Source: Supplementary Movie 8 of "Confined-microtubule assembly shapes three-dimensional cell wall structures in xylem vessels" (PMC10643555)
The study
The authors ask what the Arabidopsis microtubule-associated proteins MAP70-5 and MAP70-1 do in forming cell wall pits in xylem vessels, using mutant plants, live imaging and purified proteins in vitro.

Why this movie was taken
It is an in vitro gliding assay, with no cells. Taxol-stabilised microtubules (fluorescent ATTO565 tubulin, shown white on black) lie on glass coated with the motor kinesin-1, which propels them when ATP is present. Here the buffer contains recombinant GFP-MAP70-5 (2 µM in the figure legend and methods); only the microtubule label is shown. Short microtubules were used at low concentration to reduce contacts between them. A companion movie shows control buffer. Single panel, TIRF microscopy, one image every 5 s, 68 frames, played at 5 frames/s. Scale bar 20 µm. No clock is printed, and the time since MAP70-5 was added is not stated for this movie.

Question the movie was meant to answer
When microtubules are sparse, what shapes and paths do they have as they glide in the presence of MAP70-5?

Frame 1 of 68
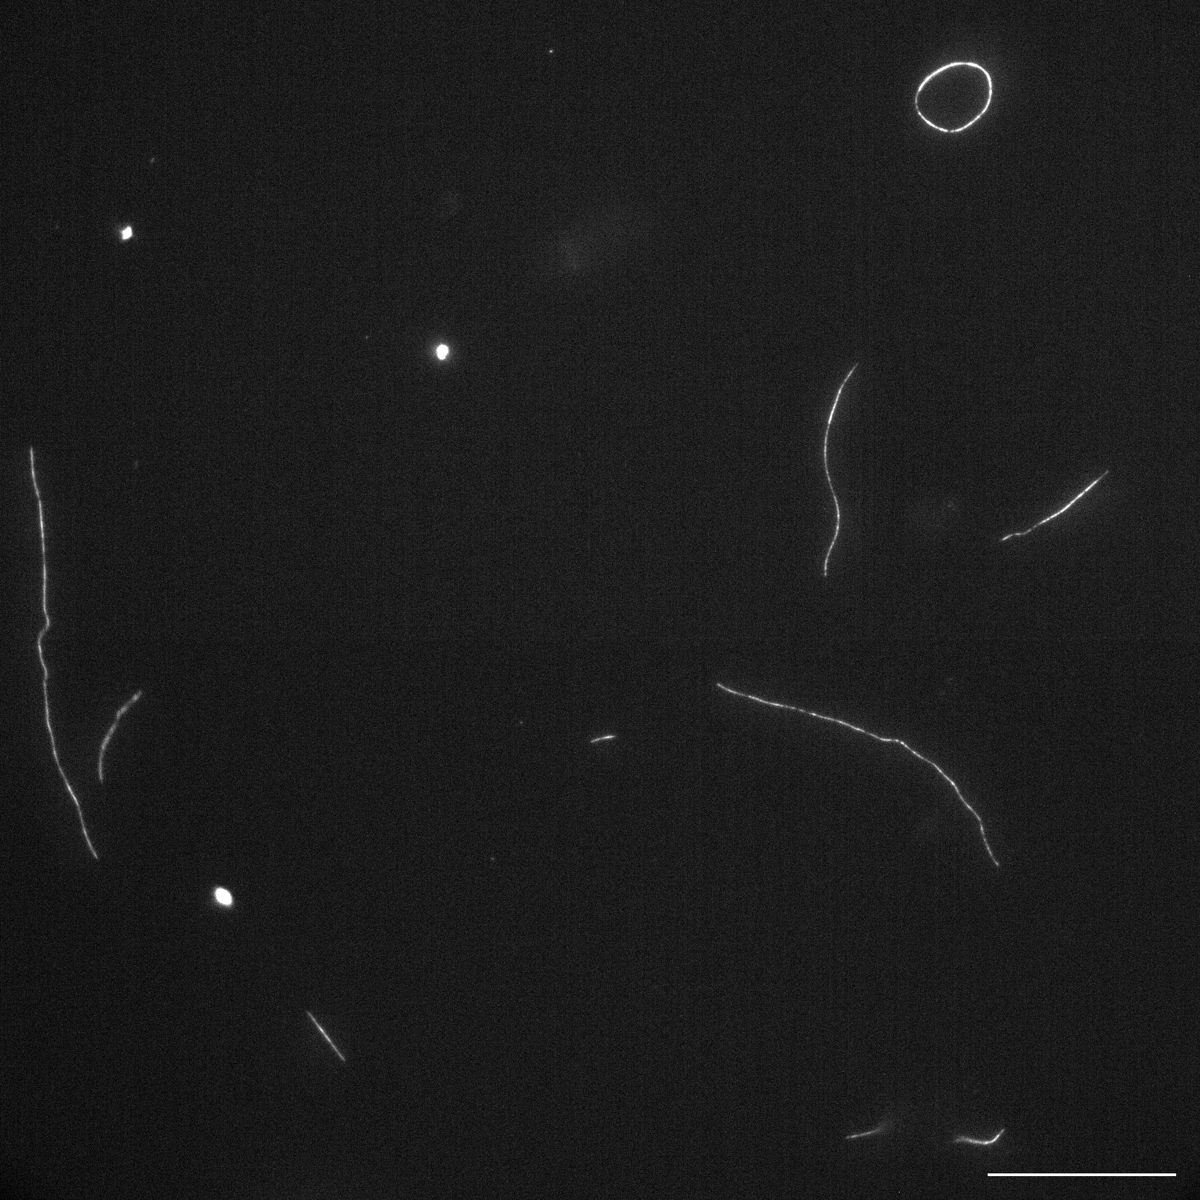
Surface-bound kinesin-1 motors are the engine here: each hydrolyses ATP and steps toward a microtubule's plus end, and because the motors are fixed to the glass, the microtubule is pushed along with its minus end leading. Taxol prevents depolymerisation, so changes in shape should come mainly from bending, breakage or association rather than growth or shrinkage. Microtubules are normally stiff, with persistence lengths often measured in millimetres, and usually glide along fairly straight paths. The experiment asks whether MAP70-5, present but not imaged, alters those shapes and paths when filaments rarely meet.

The microtubules are already well separated and differ in form. They range from about 2.5 µm to over 40 µm, and while the shortest are nearly straight, several longer ones carry smooth arcs, an S-bend or local kinks. One forms a closed ring roughly 8 µm across, a curvature far beyond what thermal bending would give. The ring looks brighter than most filaments, so it may contain overlapping turns or more than one microtubule. Near the lower edge, blurred segments suggest filaments partly lifted off the motors. The compact bright spots are probably tubulin aggregates. A single frame cannot show gliding, or whether MAP70-5, uneven motor forces or an earlier collision made the ring.

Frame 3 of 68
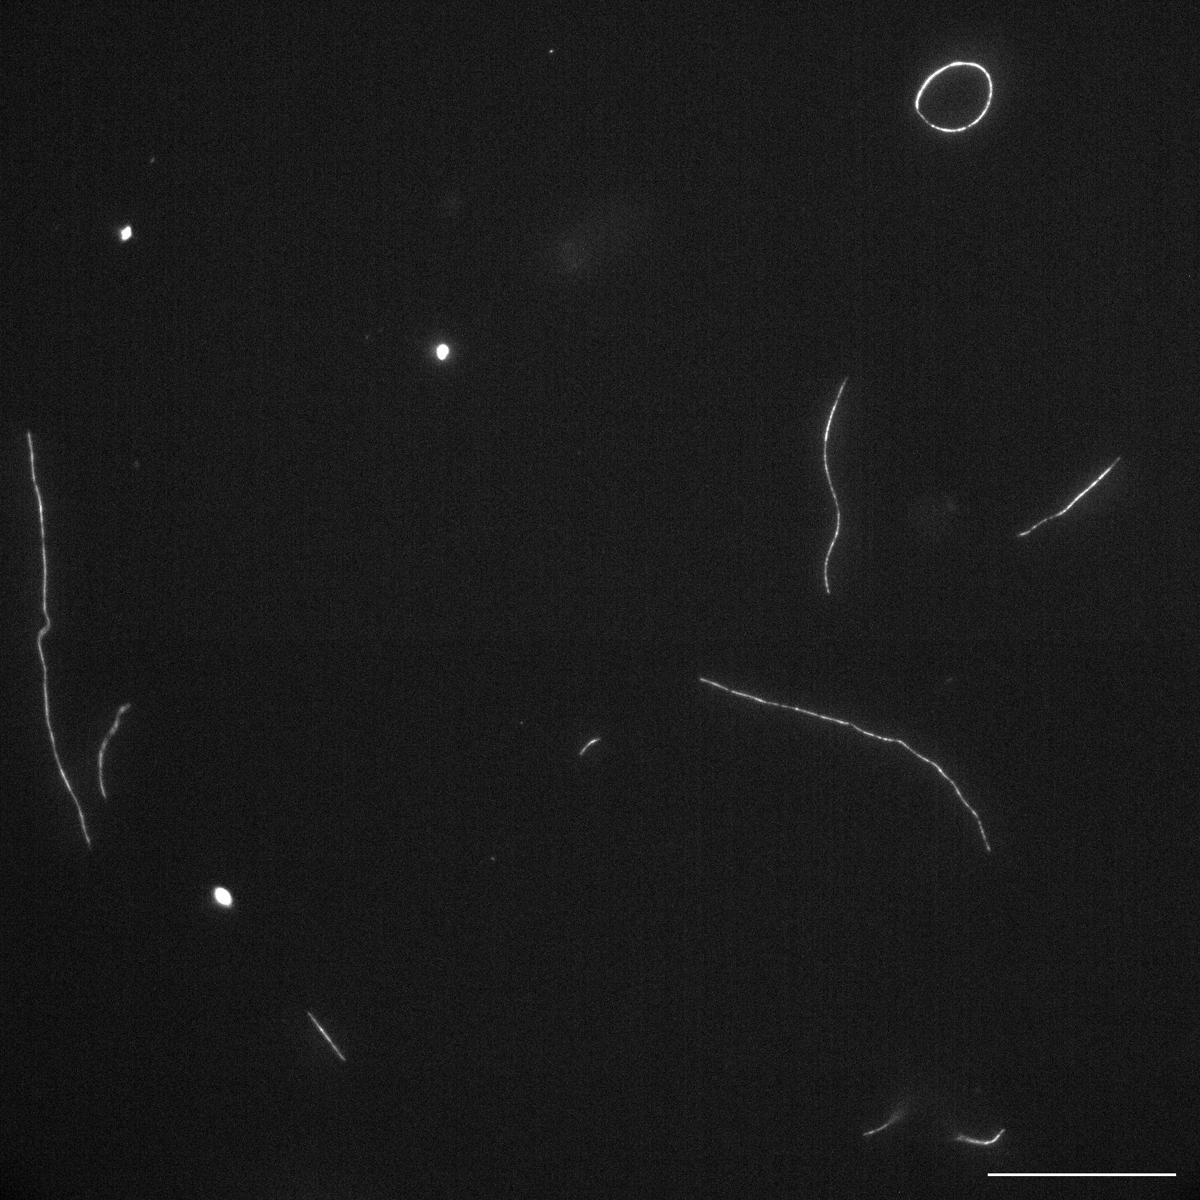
Kinesin-1 is now visibly propelling most of the microtubules, each advancing about 2 µm lengthwise without a clear change in length. Nearly all move less in the first interval than in the second, so uneven frame timing is likelier than a change in motor activity. The S-bend and the kinks of the longest microtubules stay at nearly the same place on the glass while the filaments slide through them. The leading tip therefore sets the path, probably as it swings before binding the next motor, and the body is held to that track.

Tips are still choosing new directions: the S-shaped microtubule's front has begun to curl back, and the shortest filament has turned by roughly 30° and bowed, with no neighbour touching it. The ring keeps its place, but its uneven labelling seems to shift around it, suggesting circular gliding. One short straight filament has not moved, perhaps held by inactive motors. This fits MAP70-5 favouring curved gliding, but needs the control.

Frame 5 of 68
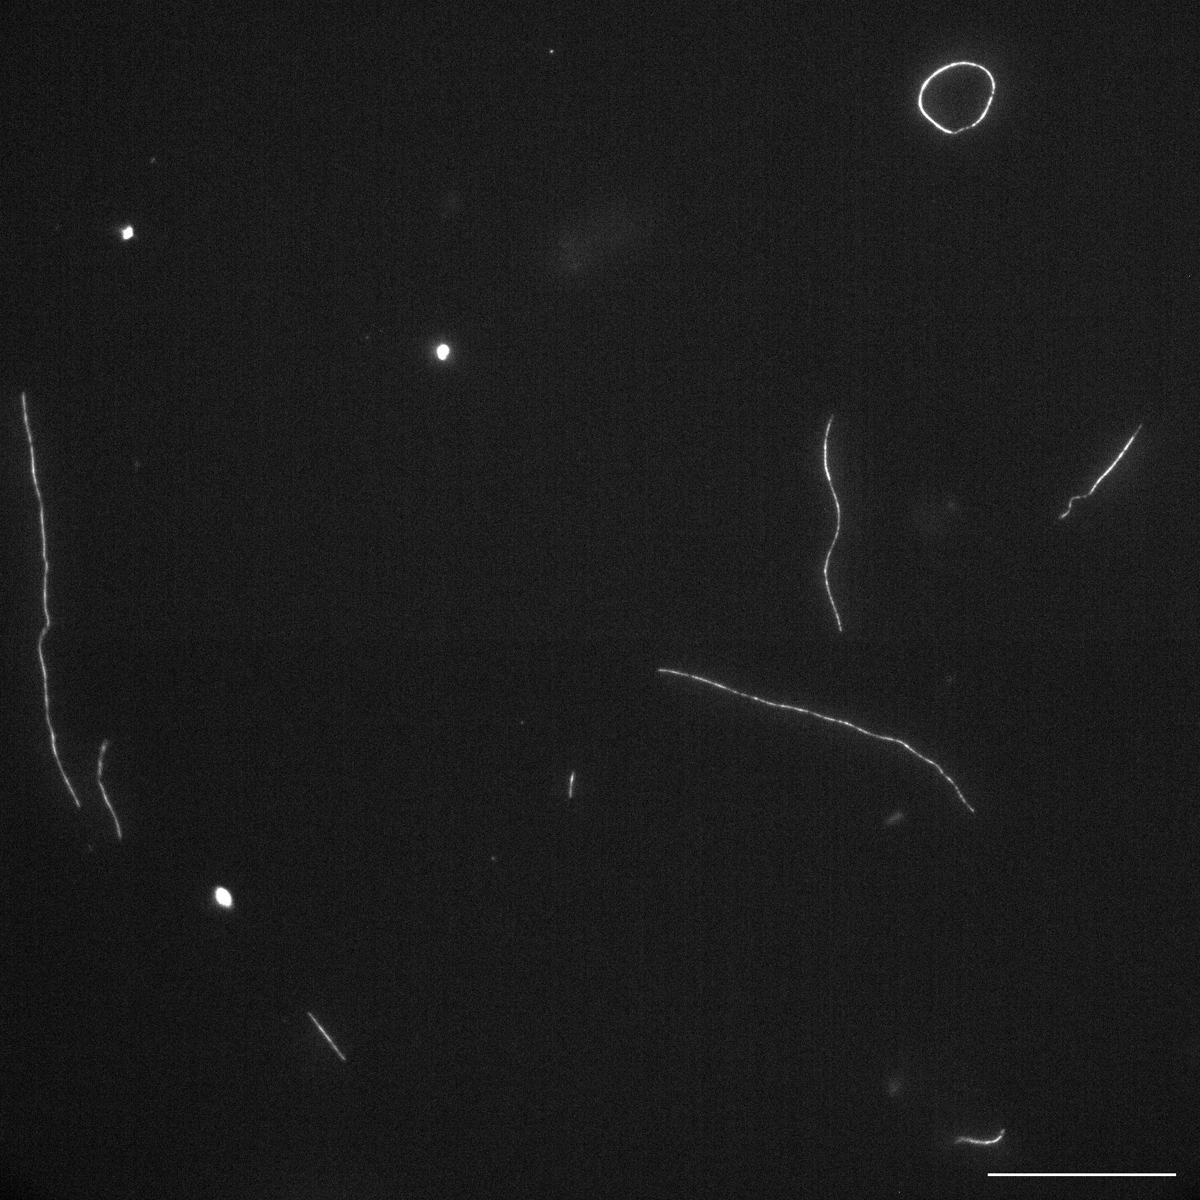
The microtubules are sliding steadily at about 0.4 µm/s, and their front ends are now steering with a shared bias. In at least four separate filaments, including the shortest, the front bends anticlockwise in this view (the image may be mirrored); the shortest has swung from diagonal to nearly vertical. The ring's dim gap and corner also travel anticlockwise at close to gliding speed, which strengthens the case for circular gliding. No filament touches another, so collisions cannot explain these turns. A shared sense of turning hints at a chiral cause, perhaps lattice twist or asymmetric MAP70-5 binding, but the sample is small.

The filament with a bright front and dimmer tail buckles sharply where the two meet. Unlike the track-bound bends, this kink moves with the filament, so the tail is probably loosely held, or is a single microtubule trailing a bundle. The blurred filament near the lower edge fades to a smudge, probably detaching. The straight and hooked filaments stay stuck.

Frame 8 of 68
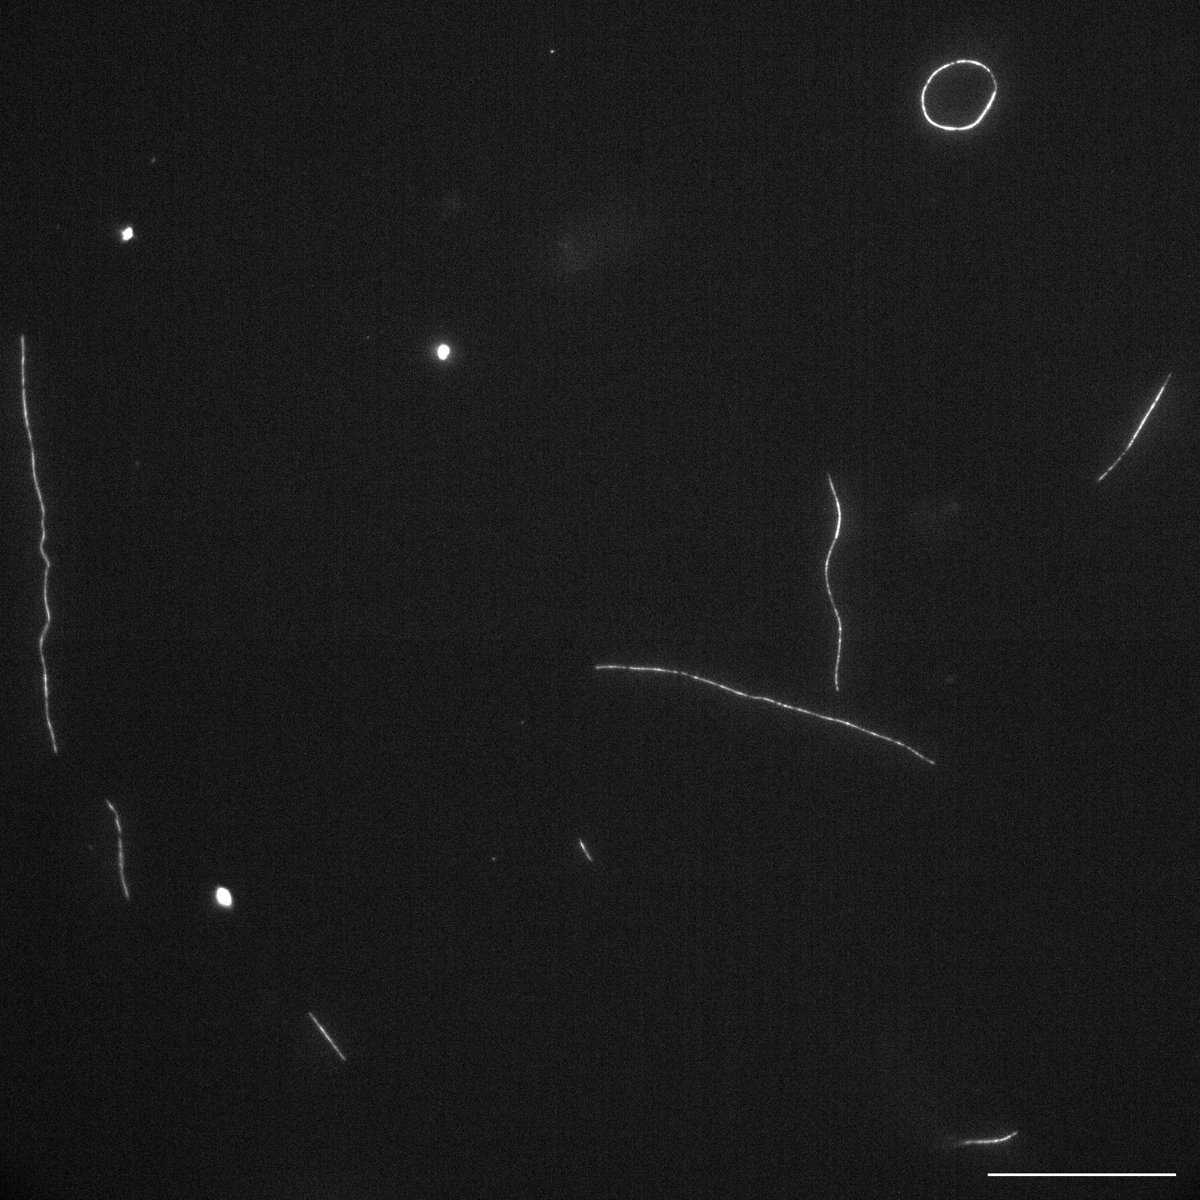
Kinesin-1 keeps sliding the microtubules at about 0.4 µm/s, but their steering looks less uniform than I suggested. The shortest filament turns a further 30° or so anticlockwise, and the long diagonal one bends gently the same way. The S-shaped filament, however, turns its front clockwise and repeats its wave, still without touching a neighbour. MAP70-5 may therefore favour bending without fixing its direction; random tip swings between motors could also produce this undulating path.

The ring shows sustained turning: its dim gap travels roughly a quarter-turn anticlockwise at about gliding speed, while its corner at the bottom smooths out. This is continued circular gliding in nearly the same place.

The kinked tail near the right edge is drawn out straight without obvious loss of length, so elastic recovery of a loosely held tail fits better than breakage. Contrary to my last note, the hooked filament is not wholly stuck: its hook opens and its other end blurs, suggesting partial release. The two blurred smudges disappear, probably through detachment.

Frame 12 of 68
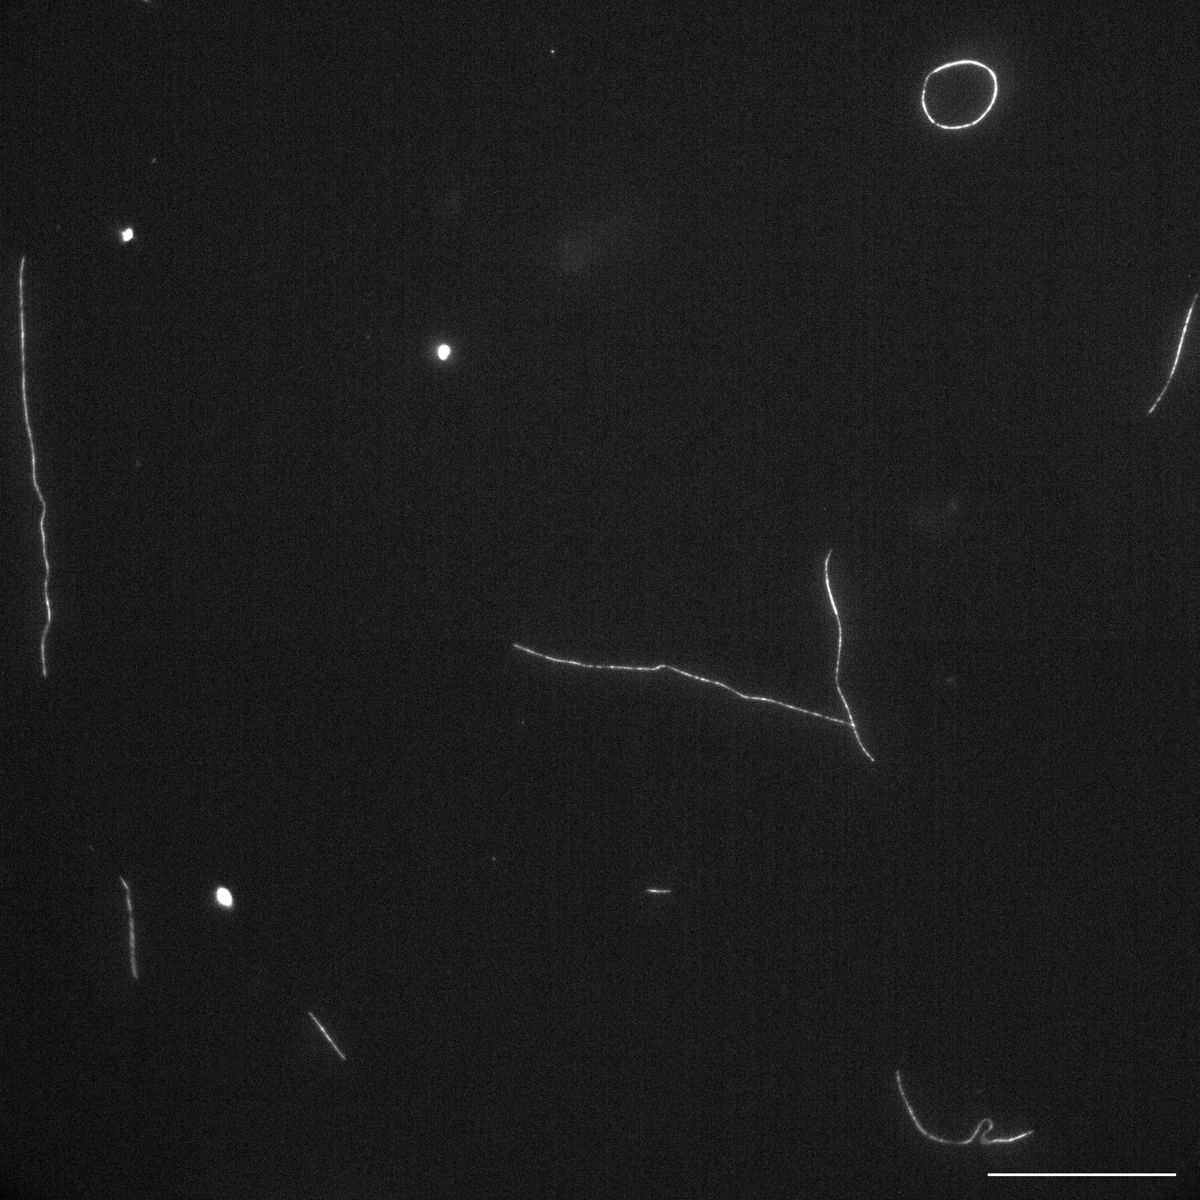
Kinesin-1 now drives the first clear crossing, and MAP70-5 neither stops nor aligns the two microtubules. The S-shaped filament swings its front anticlockwise before touching its long neighbour, then crosses it obliquely. Its tip blurs briefly, probably lifting over the other filament, before returning to focus, and both keep gliding at about 0.4 µm/s. One brief contact cannot rule out weak crosslinking.

Bending still reverses: the long filament's front switches to clockwise, whereas the shortest turns about 60° more anticlockwise without contact. The ring keeps circling in place.

The hooked filament's unseen length settles onto the motors, its blurred arm sharpening into a long curve, and a loop then grows beside its slow right end. Motors probably push the landed arm toward a held or poorly driven front, so compression buckles it; this loop need not reflect MAP70-5-induced curvature. The earlier blur was therefore a raised part of this filament, not evidence that it was leaving the surface.

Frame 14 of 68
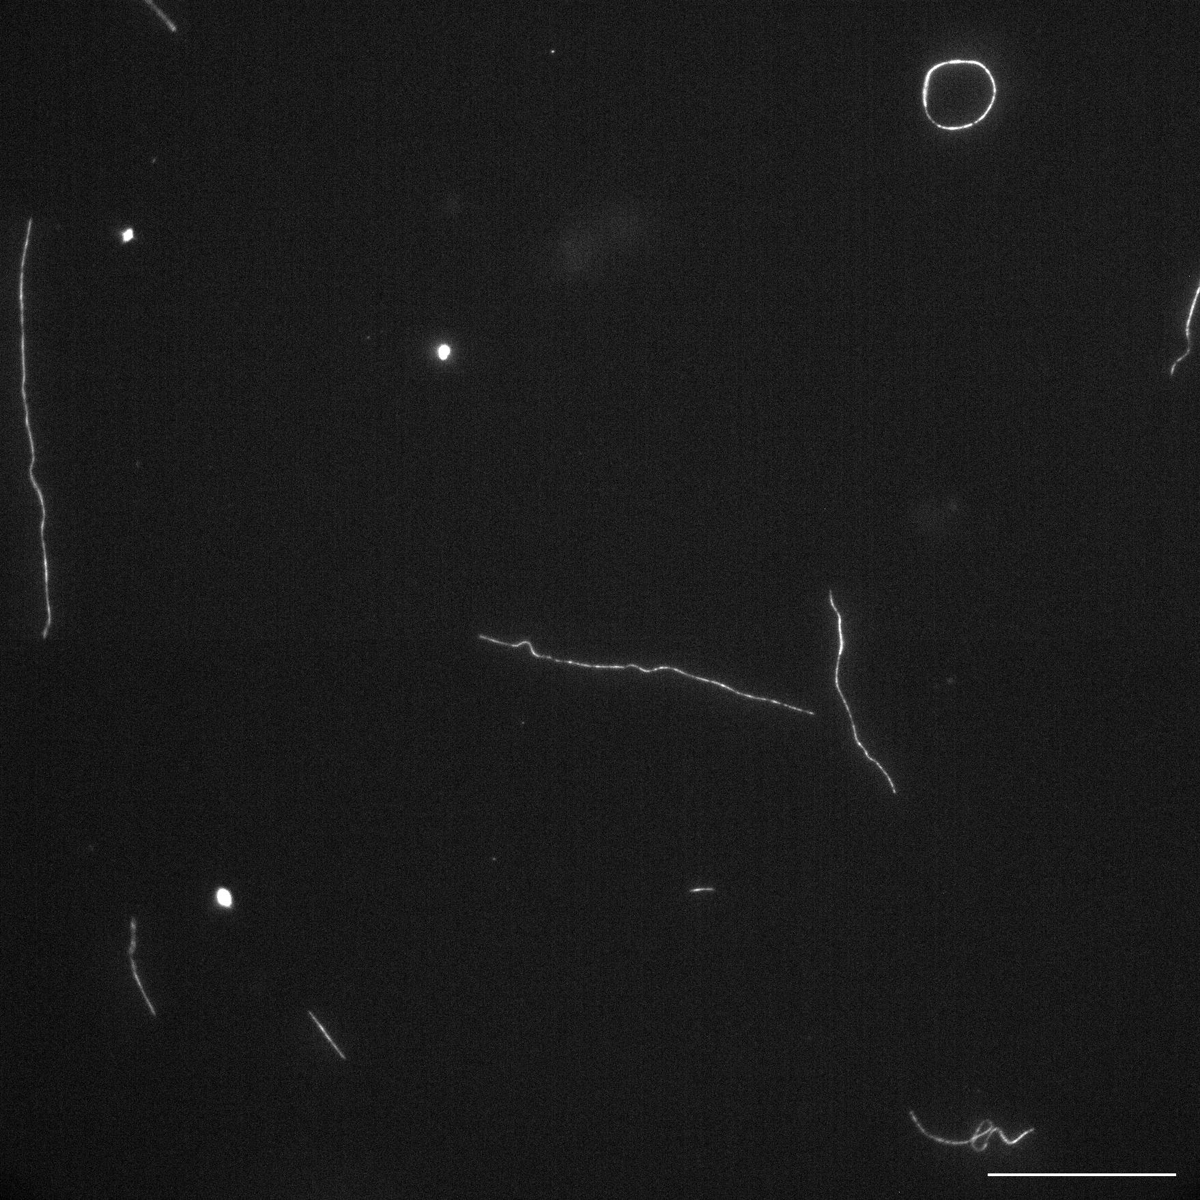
Kinesin-1 keeps pushing microtubule bodies even where the front lags, so compression is now producing bends of its own. The hooked filament shows this best: its rear advances about 4.5 µm while its right end stays fixed, and the excess length closes into a tight, self-crossing loop, with a new wave beside the held end. This supports front-end pinning. Similar loops are known from pinned microtubules in other gliding assays, so they need not require MAP70-5.

The long filament also develops a kink just behind its front, which advances slightly less than its tail. Path bends therefore do not all come from tip swings, as I first suggested. Near the right edge, the dim tail buckles again while advancing at least at gliding speed; it is probably being driven into a slower front, not loosely held.

The crossed filaments separate without visible dragging, arguing against stable crosslinking at that contact. Free fronts still curve in both directions, and the ring keeps circling in place.

